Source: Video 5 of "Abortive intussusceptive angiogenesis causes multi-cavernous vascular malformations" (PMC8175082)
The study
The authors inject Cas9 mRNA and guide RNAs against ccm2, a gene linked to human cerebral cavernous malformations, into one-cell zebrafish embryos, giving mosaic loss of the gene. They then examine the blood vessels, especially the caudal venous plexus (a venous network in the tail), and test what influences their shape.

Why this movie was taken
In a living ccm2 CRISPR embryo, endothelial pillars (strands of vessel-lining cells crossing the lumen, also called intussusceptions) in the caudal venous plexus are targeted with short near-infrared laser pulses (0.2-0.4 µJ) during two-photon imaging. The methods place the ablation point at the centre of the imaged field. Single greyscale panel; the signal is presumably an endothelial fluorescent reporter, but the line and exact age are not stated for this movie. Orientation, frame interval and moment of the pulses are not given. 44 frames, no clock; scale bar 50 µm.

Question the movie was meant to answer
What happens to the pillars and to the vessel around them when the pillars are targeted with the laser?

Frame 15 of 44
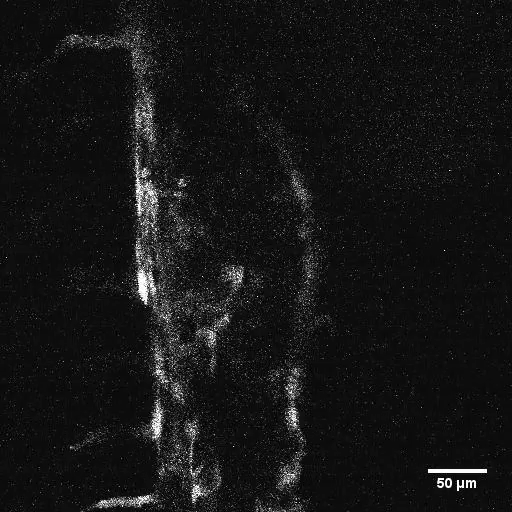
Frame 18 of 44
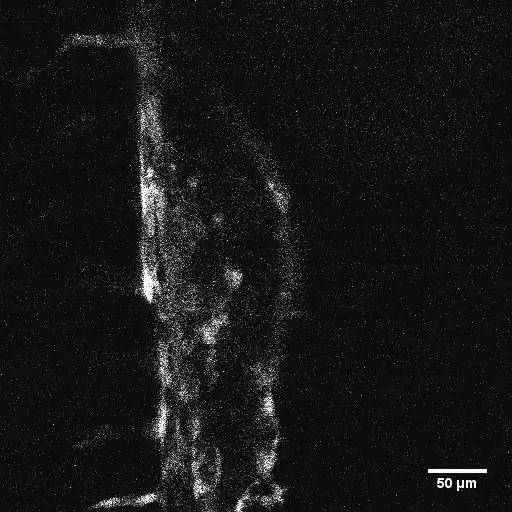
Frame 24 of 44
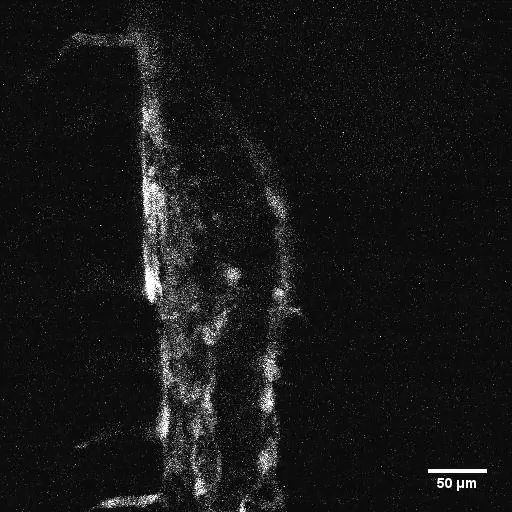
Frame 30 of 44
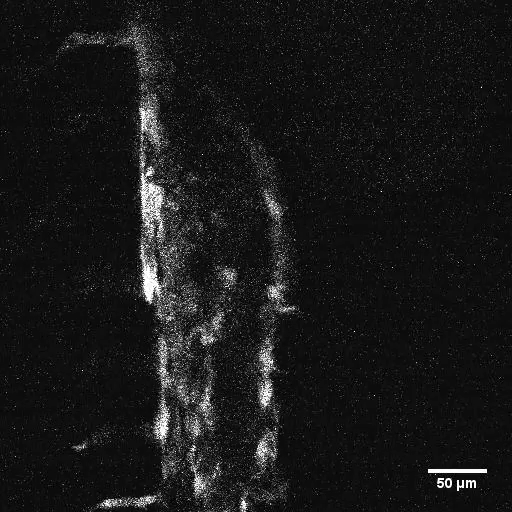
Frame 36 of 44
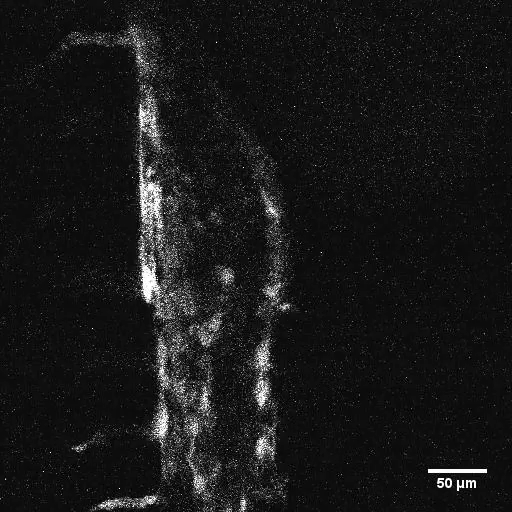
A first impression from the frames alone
The outer wall shortens along the vein axis as well as moving inward. Seen: bright wall cells on the two sides of the target slide toward each other over many frames, while the intersegmental-like branch at one end of the field stays fixed. The fine process moves less than the cells further away, so the movement looks graded rather than a rigid slide. Inference: the wall seems to have been stretched lengthwise as well as around its girth, and relaxes in both directions when load falls. A cut tether alone would not obviously do this. Active endothelial contraction is an alternative.

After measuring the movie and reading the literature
Ballooned fish vein shortens as well as narrows
In the one zebrafish embryo filmed, after a laser cut the internal strut of a ballooned tail vein, the outer wall moved inward and most marks on it also moved closer together along the vein, by roughly a sixth to a quarter overall; whether the wall recoiled passively or contracted actively was not tested, and a change of focal plane blurs the first frames.

What is not tested comes first: this is one embryo and one ablation, with no 3D tracking, ROCK block, heart stop or pressure reading. The movement is seen; its cause is inferred.

Zebrafish with mosaic loss of ccm2 develop ballooned tail veins crossed by endothelial pillars. Here the central pillars are cut by laser around frames 13-14 and the outer wall collapses inward. The first reader proposed that the wall also shortens along the vein. In this movie it does.

Two lower-wall nuclei slide 28-31 um toward the target along a straight stretch of wall, against tracking scatter below 1 px. Two fine processes, an independent pair of marks, close from 88 to 65 px; the nuclear pair closes from 63.9 to 52.3 px. These distances were steady before the cut. The dorsal wall and branches stay within about 3 px axially, so this is not drift.

Three limits apply. First, most of the upper spot's net motion is inward movement of a sloping wall; about 10 px is true sliding. Second, focus changes in frames 14-19, so the 15-26% totals depend on matching marks through blurred frames. After frame 20, 6 of 7 spacings shorten, by 4-16%. The seventh, between the two nearest lower nuclei, lengthens by 20%, so shortening is not uniform. Third, axial motion nearly stalls around frames 19-23 before resuming, and process spacing lengthens slightly at the end.

Narrowing is 22-23%, similar to the axial totals. A simple pressurised cylinder should stretch mainly round its girth, and engineered endothelial tubes raise tension only in that direction (PMC12176649). Comparable strains suggest a sac-like lesion or lengthwise tension; this is inference. The wall below the field may have lengthened, so net shortening of the vein is not claimed.

I favour passive recoil (55%) because inward motion starts at once. Active contraction (25%) fits the resumed axial phase, and this plexus can constrict within minutes through ROCK (PMC8564058). A plane artefact alone is possible (15%).

The source paper reports only diameter (93.4 to 69.4 um; 29+-4% in three experiments). Fig. 3E,F contain the axial shift, unannotated. I found no print report of axial recoil in such a lesion, though two-way recoil of an unloaded elastic wall is a familiar kind of event. The deciding test is 3D nuclear tracking through ablation with ROCK blocked, and through a reversible heart stop with pillars intact.

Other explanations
1. Active endothelial contraction, alone or as a second phase: about 25%. For: axial motion resumes after a near-stall; the same plexus shrinks within minutes, filmed every 20 s, on an LPA6 agonist through ROCK (PMC8564058); laser injury might release such signals (inference). Against: inward motion starts with no visible lag. Test needed: ROCK inhibition, reversible heart stop. Neither is available here.

2. Plane change or swapped cells: about 15% as the whole explanation, and certainly contributing in f14-19. For: process 1 fades, the lower wall blurs (peak 211 -> 173), the dorsal wall brightens, the nearest nuclei change spacing. Against: marks keep their order and the strand joining the lower nuclei is preserved; 6 of 7 spacings still shorten, by 4-16%, after f20. Two points both lying in one optical plane cannot be foreshortened by tilt, but that the movie is a single plane is inferred. Test needed: 3D tracking, not available.

3. Geometry only, a bulge flattening at constant wall length: about 4%. For: it accounts for most of the upper spot's net path. Against: arc lengths and straight-wall spacings fall.

4. Whole-tail drift or twitch: about 1%. Branches and dorsal wall move 0-3 px axially.

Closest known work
Nearest: PMC8175082 (source, opened): same movie, diameter loss only. What is left as new is the axial shortening of the outer wall, in one embryo.
PMC8564058 (opened by passages): rapid ROCK-dependent constriction of the zebrafish caudal venous plexus after an LPA analogue. Same vessel, minutes-scale imaging; it measures the long axis of the lumen cross-section, not axial wall strain, and has no ablation.
PMC12848307 (opened by passages): radial and axial endothelial strain in zebrafish intersegmental vessels over days; laser cuts of actin bundles, circumferential ones recoil most; Ccm1 anchors them. Slow remodelling and subcellular cuts, not unloading of a lesion.
PMC12176649 (opened by passages): in engineered endothelial tubes, pressure raises circumferential but not longitudinal tension; a contrast to the comparable strains here.
PMC10706262 (opened by passages): normal caudal plexus pillars; a branch closes 'as if the pressure... disappeared and the tube now relaxed'. No strain.
PMC7125298 (abstract only): collecting lymphatics are likely under axial strain in vivo.

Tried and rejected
Whole-field drift (rejected). Cut tether pulling the wall inward (wrong direction for a tensile tether). Treating the whole upper-spot slide as axial strain (rejected: mostly normal motion). The nearest nucleus as a strain mark (unreliable before f16, and against shortening afterwards; reported, not dropped). Inner strands before versus after ablation (most matches too weak). Frame interval from the '25 s before/after' labels (which frames were used is not certain). Single-exponential fits (inward about 3.3 frames, axial about 6-11; too rough to rank, and they miss the near-stall).

